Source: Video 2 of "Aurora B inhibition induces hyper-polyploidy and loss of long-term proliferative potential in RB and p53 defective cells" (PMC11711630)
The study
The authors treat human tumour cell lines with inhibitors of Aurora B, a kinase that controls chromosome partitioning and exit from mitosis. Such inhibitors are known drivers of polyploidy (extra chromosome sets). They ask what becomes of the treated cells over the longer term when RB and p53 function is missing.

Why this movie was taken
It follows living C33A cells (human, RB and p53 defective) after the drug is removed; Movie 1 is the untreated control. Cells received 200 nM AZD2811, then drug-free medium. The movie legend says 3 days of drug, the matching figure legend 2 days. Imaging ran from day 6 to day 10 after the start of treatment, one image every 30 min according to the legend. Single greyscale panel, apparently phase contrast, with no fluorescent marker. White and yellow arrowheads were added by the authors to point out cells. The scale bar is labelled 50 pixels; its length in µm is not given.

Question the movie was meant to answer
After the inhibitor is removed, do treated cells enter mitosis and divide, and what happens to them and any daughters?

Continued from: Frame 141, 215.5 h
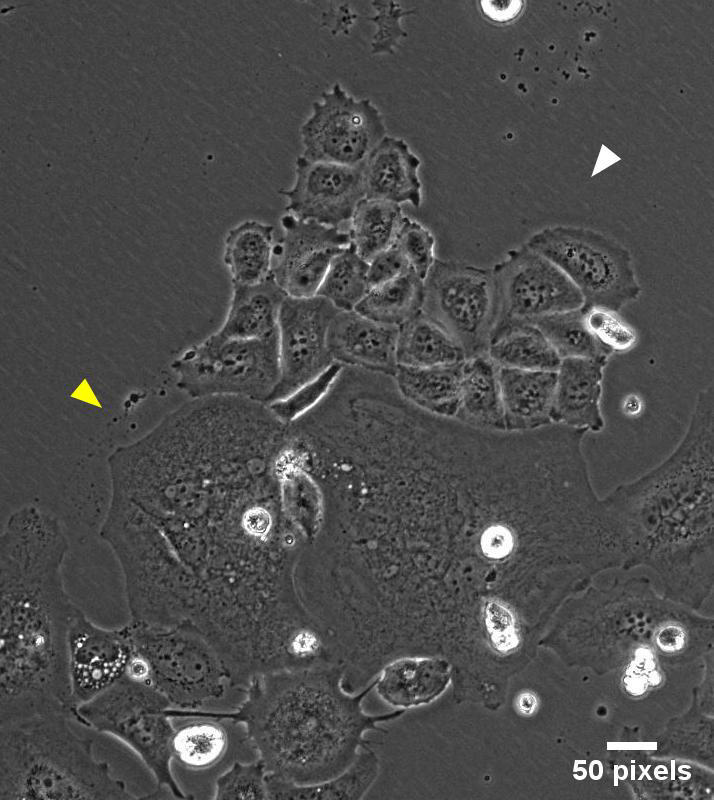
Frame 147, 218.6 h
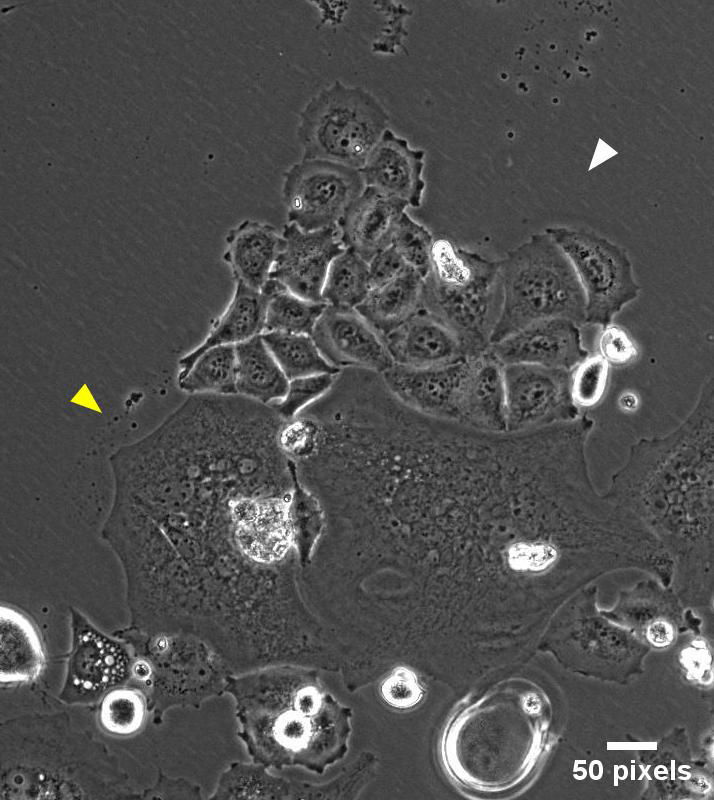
The giant below, as suspected, was in mitosis, and it exits quickly. It is a smooth sphere by 216.5 h, blebs into lobes at 217.5 h and is flat again by 218.6 h. One spread cell carries two bright round bodies, which may be small daughters, extruded fragments or cells that landed there. Furrowing therefore probably failed, or cut off only small portions.

Smaller cells do better. At the row's yellow-arrowhead end, two neighbours round between 217.0 and 217.5 h, and four small cells occupy their place by 218.6 h, fitting two bipolar divisions. A flat cell beside the central giant contracts onto spiky retraction fibres at 217.0 h and leaves two flat cells by 218.0 h.

At the row's opposite end, one cell rounds at 217.0 h and no clear daughters follow; another rounds by 218.6 h, perhaps entering mitosis. The lobed mass from the star-shaped cell has not respread, favouring death. The central giant remains in interphase; the huge sphere that appears below it probably drifted in.

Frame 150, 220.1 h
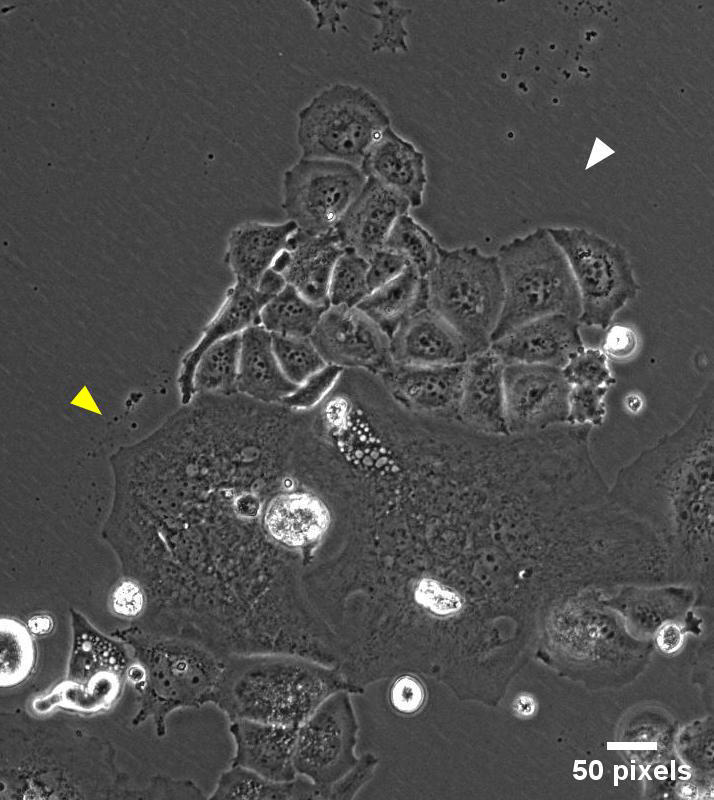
The giant below shows partitions after its mitosis, which weakens my reading that furrowing had failed. The flat sheet it left at mitotic exit now resolves into three polygonal areas with sharp borders by 220.1 h, as the bright bodies over it disappear. This fits a multipolar cleavage with daughters that first overlapped while respreading, but whether they are fully separated cannot be told from outlines alone. Whether those bodies drifted off or flattened into the group is unclear.

The row's rounded cell was indeed in mitosis. It is a sphere at 219.1 h, two lobes at 219.6 h and two flattening daughters with ruffled, blebby margins by 220.1 h, a prompt bipolar division. Its round neighbour stays unspread.

A small body at the giants' border is joined at 219.1 h by a flattened, vacuole-filled region, probably a stressed cell respreading. The sphere at lower left draws out into a contorted shape, either dying or migrating. The huge sphere departs without daughters, supporting drift. The central giant remains in interphase.

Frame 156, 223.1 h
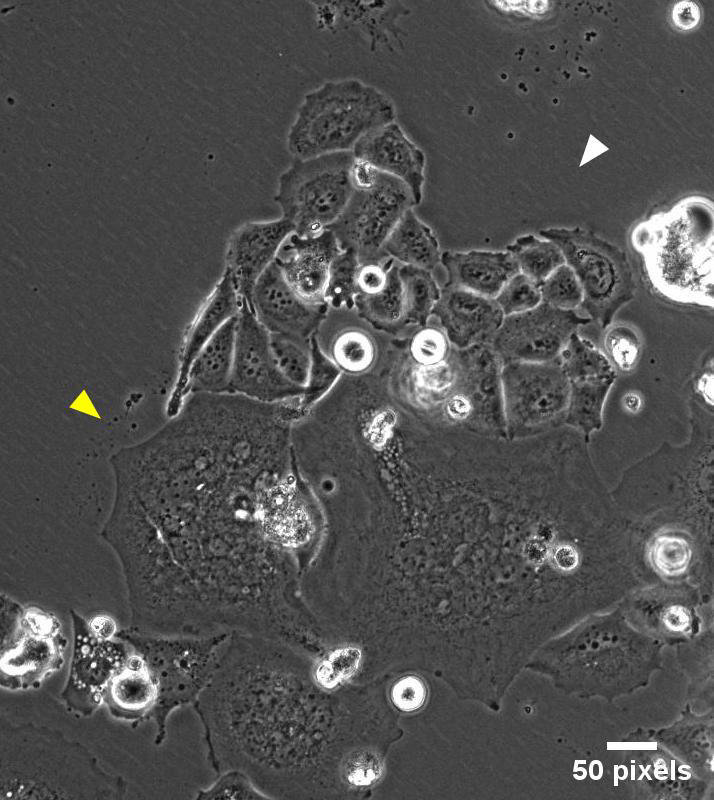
Furrowing and lasting separation come apart again: the giant below becomes one cell. Its three sharp-bordered outlines persist at 220.6 h but give way by 221.1 h to a continuous sheet around a granular, probably multinucleate centre. Furrows or incomplete bridges probably regressed, though this picture cannot show why.

In the row, two neighbouring broad cells finish mitosis differently. One is a sphere with a metaphase-like dark band at 221.1 h and a pair by 221.6 h, fitting bipolar division. The next is still flat at 221.6 h, round at 222.1 h and three small cells by 222.6 h, probably from a tripolar spindle. A third rounds by 221.1 h and remains spherical at 223.1 h, its dark band changing orientation, which suggests spindle rotation during slower mitosis.

A cell in the upper subgroup appears to leave two daughters by 221.1 h, and two others round by 222.6 h. The row's blebbing outer daughters spread and persist. The central giant remains in interphase.

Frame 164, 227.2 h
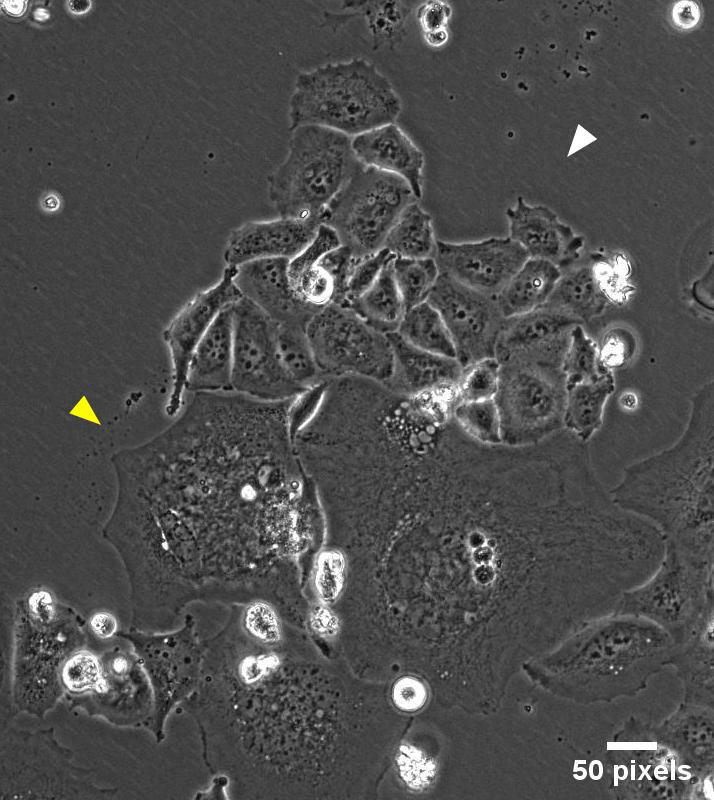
The proliferating lineage completes several mitoses, again by different geometries. The row cell whose metaphase-like band had been turning becomes two stacked lobes at 223.7 h, apparently split perpendicular to the band's last orientation, so its slow mitosis probably ended in bipolar cleavage. Its products then differ: one lobe spreads while the other stays a small sphere until at least 226.2 h. The larger sphere beside it shows three lobes at 223.7 h, suggesting a tripolar spindle. By 227.2 h a broad cell and smaller neighbours occupy the area, so whether all three daughters stayed separate is unclear. Nearer the central giant, two bright lobes at 226.7 h become a small flattening pair by 227.2 h, fitting recovered furrowing.

Other cells look less healthy. The fan-shaped cell at the row's outer end is spread at 226.7 h but replaced half an hour later by a ragged bright mass, more suggestive of death than smooth mitotic rounding. At lower left, one round cell respreads by 223.7 h, while its vacuole-filled neighbour contracts and blebs by 226.7 h, perhaps dying. The giants remain spread, without visible mitosis.

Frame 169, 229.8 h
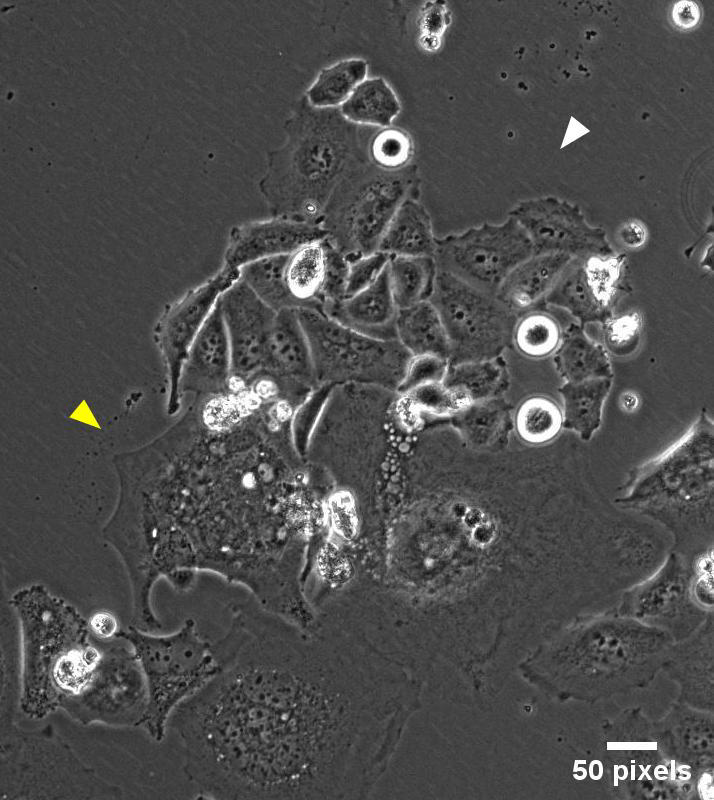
The dividing lineage keeps entering mitosis in quick succession, with different delays before cleavage. The uppermost cell contracts at 228.8 h, is lobed by 229.3 h and is a flattening pair by 229.8 h. Its neighbour rounds earlier, at 227.7 h, yet remains a smooth sphere at 229.8 h, so its chromosomes may be slower to align. A row cell beside the central giant rounds by 229.3 h and is separating into two lobes half an hour later, again fitting bipolar cleavage. Two other flat cells round between 229.3 and 229.8 h, probably entering mitosis.

The central giant changes internally: from 228.8 h a thick ring sharpens around its nuclear region, while vacuoles string out toward it. A similar textural change preceded its earlier rounding, so it may be preparing for mitosis, though stress could look similar. The yellow-arrowhead giant's lower margin draws back into an arch, but the cell remains spread. The fan-shaped cell's ragged mass has neither smoothed nor respread, which supports death.

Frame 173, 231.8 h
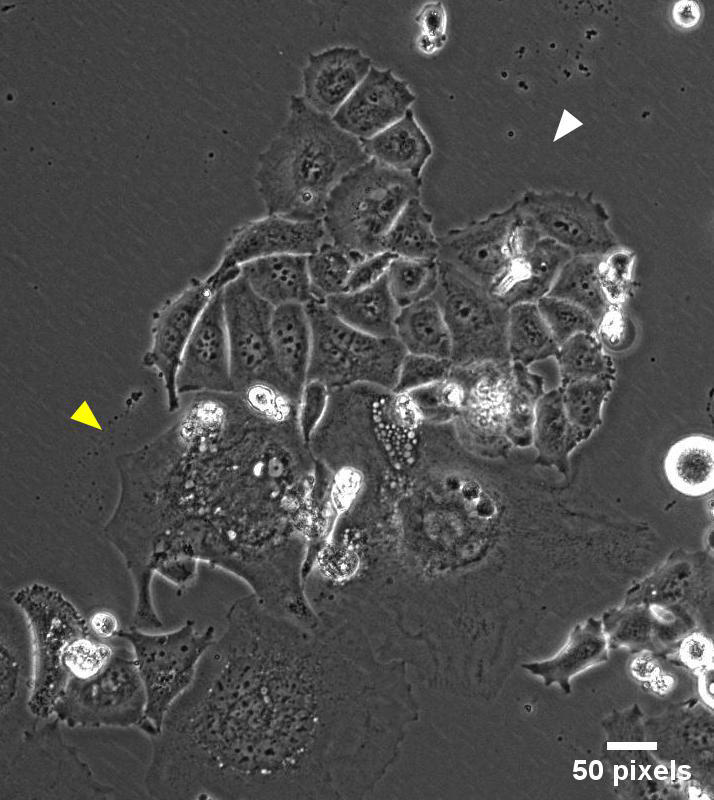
Cells of the dividing lineage leave mitosis in contrasting ways. The two spheres at the row's outer end are each in two lobes by 230.3 h and have flattened into four adjoining cells by 230.8 h, fitting bipolar division with effective furrowing. The slower sphere below the uppermost pair instead respreads between 230.3 and 230.8 h as one small cell, with no cleavage seen. After about three hours round, it probably slipped out of mitosis undivided, although a furrow between frames or loose attachment cannot be excluded.

Larger cells also enter the cycle. At far right, a broad cell contracts from 230.3 h into a huge smooth sphere that persists at 231.8 h, suggesting mitosis. A flat cell below it rounds centrally at 230.8 h, shows two dark bands at 231.3 h, perhaps separating chromosomes, and is replaced by smaller cells by 231.8 h.

The central giant keeps its perinuclear ring; its outer margin becomes streaked, probably retracting, but it has not rounded. Bright bodies landing on the row probably drifted in.

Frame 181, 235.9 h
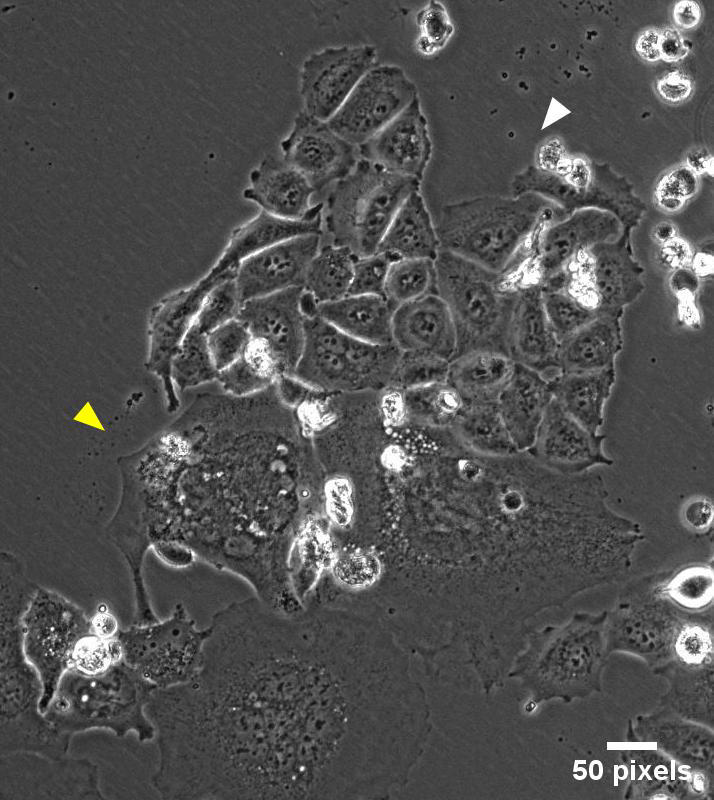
Cells of the dividing lineage still enter and leave mitosis promptly, nearly four days into imaging. In the upper subgroup, the broad cell is flat at 232.3 h, two bright lobes at 233.4 h and two small spread cells by 233.9 h, fitting bipolar division with effective furrowing. At the row's yellow-arrowhead end, a cell flat at 234.4 h is two rounded lobes by 235.4 h; small cells replace it by 235.9 h beside a still-bright body, so its exact daughter count is uncertain.

The central giant remains flat. Its perinuclear ring becomes less distinct and its outer margin pulls into a sharper, tapered edge, which weakens my suggestion that it was preparing for mitosis; slow retraction or stress is as likely.

The huge sphere at far right is gone by 233.4 h with no attached daughters, so its mitosis stays unproven. Most bright bodies crossing the row leave intact cells beneath, marking them as loose, probably dying cells. Their growing number nearby suggests continuing loss alongside proliferation.

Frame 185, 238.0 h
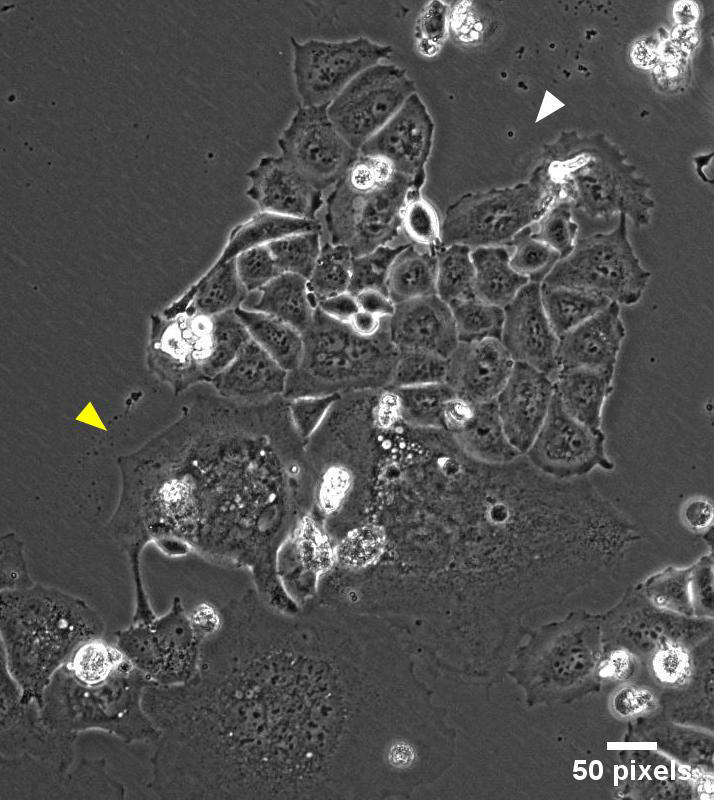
Mitosis in the dividing lineage is now frequent and fast, with bipolar and apparently tripolar divisions side by side. Toward the white arrowhead, a broad cell is a smooth oval sphere at 236.9 h and three small cells half an hour later. All three are still separate and spreading at 238.0 h. Farther along the row, a triangular cell draws in at 237.4 h and shows three bright lobes at 238.0 h. Both fit tripolar spindles, probably from extra centrosomes; furrowing works, but chromosome shares are likely unequal.

Three other cells split in two: one near the white arrowhead, and two at the yellow-arrowhead end, whose paired daughters are flattening by 237.4 h. Such rapid exits suggest little checkpoint delay, although spindle attachments are unseen. A further triangular cell rounds onto retraction fibres by 238.0 h, probably entering mitosis.

Both giants stay flat, so proliferation remains with the smaller cells. The bright lobed mass on the row's outer end is probably a dying cell that landed there.

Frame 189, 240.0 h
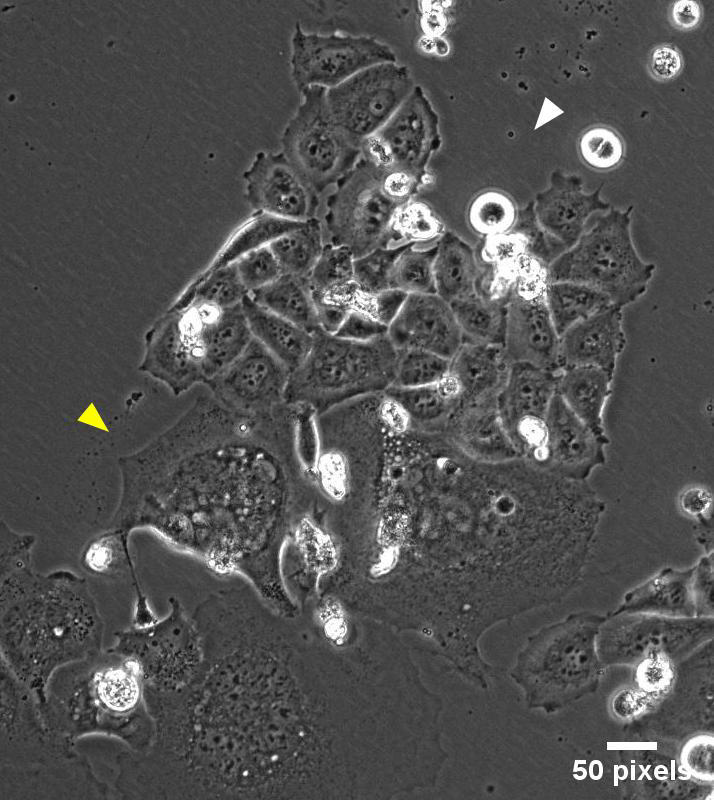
Cells of the dividing lineage are still entering mitosis at day 10. Two broad cells near the white arrowhead lie flat at 239.0 h, pull in together by 239.5 h and are smooth spheres at 240.0 h; the outer one has a plate-like band fitting aligned chromosomes. Such close timing would suit sisters, although their relationship is unproven. Their outcomes are not yet seen.

The triangular cell from the last note stays round from 238.0 to 239.5 h, then becomes a granular, lobed mass. It may be blebbing at exit after a longer mitosis, or dying. The trilobed cell flattens quickly from 238.5 h, and small cells remain around a bright body lying there, consistent with tripolar division, though their number is partly hidden.

Both giants remain in interphase. The central giant's tapered edge withdraws to a blunter margin, and the yellow-arrowhead giant's lower edge pulls into a thicker arch, suggesting slow retraction or stress. Proliferation therefore continues mainly in smaller cells after the drug is removed, which fits recovered Aurora B function, although nothing in this movie reports the kinase's activity.

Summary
Recovering Aurora B probably lets C33A cells correct spindle attachments and furrow again, but cell fates diverge. Two moderately enlarged flat cells near the white arrowhead divide between 147.6 and 149.6 h. Their row holds about nine cells by 172.1 h, one of which apparently landed from outside. Third-round mitoses begin at 179 to 184 h, and a crowded patch is still entering mitosis at 240.0 h. Most divisions look bipolar, but several yield three cells (168.0, 205.8, 210.4, 222.6 and 237.4 h) and one four lobes (176.2 h).

Giants also enter mitosis but keep their daughters apart poorly. The central giant rounds by 172.1 h, blebs at 173.6 h and merges into one sheet by 179.2 h. It then stays in interphase, apparently multinucleate, to the end. The giant below repeats this between 214.5 and 221.1 h. The yellow-arrowhead giant contracts by 175.7 h and partly separates: an arc-shaped product with its own nucleus appears by 178.7 h, collapses at 201.7 h and is gone by 206.3 h. Throughout, other cells round, shrink or detach, many probably dying.

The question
Partly answered. Treated cells clearly enter mitosis after drug removal, and some divide: 147.6 to 151.7 h shows the first divisions, 166 to 172 h and 183 to 190 h show daughters dividing again. Giants enter mitosis too, but lasting separation mostly fails (171 to 179 h, 214.5 to 221.1 h). Daughters therefore proliferate, remain as giant cells or are lost, as at 201.7 to 206.3 h. One pair of likely sisters shows the split: both round by 179.2 h, one respreads undivided by 181.8 h, the other breaks up at 183.8 h.

A texture-based estimate of occupied area rises from 15 to 71% in the untreated control, but from 41 to 63% here and 20 to 31% in a second treated field. This suggests slower net expansion, although starting densities differ and the estimate is not a cell count. Chromosome content and sharing, death markers, Aurora B activity and each founder's drug exposure are not shown. Several detached or overlapping cells cannot be followed, and one field gives no frequencies.

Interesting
1. Multipolar cleavage need not end a lineage: all three apparent products of the 168.0 h division divide again by 190 h. Extra centrosomes may persist and keep generating unequal genomes; after heat stress, cells made polyploid by cytokinesis failure also divide more often multipolarly than bipolarly (PMC6721694). Confidence is moderate, because poles are unseen and one landed cell lies beside these three. Image centrin and H2B live, then sequence single daughters, with untreated cells compared.

2. Giants show separate outlines for hours or less, then become one sheet. Furrows or bridges may regress, leaving several nuclei; overlapping daughters or fusion are alternatives. Confidence is moderate. Membrane and midbody markers would separate these, and EdU would show whether the long interphase that follows includes DNA replication.

3. Patch cells at 240.0 h look smaller than their founders at 144.0 h. Successive divisions, unequal or reductive, might restore smaller size, but crowding alone could reduce spread area. Confidence is moderate for area and low for cause. Track lineages while measuring volume and DNA content, and replate the cells sparsely.

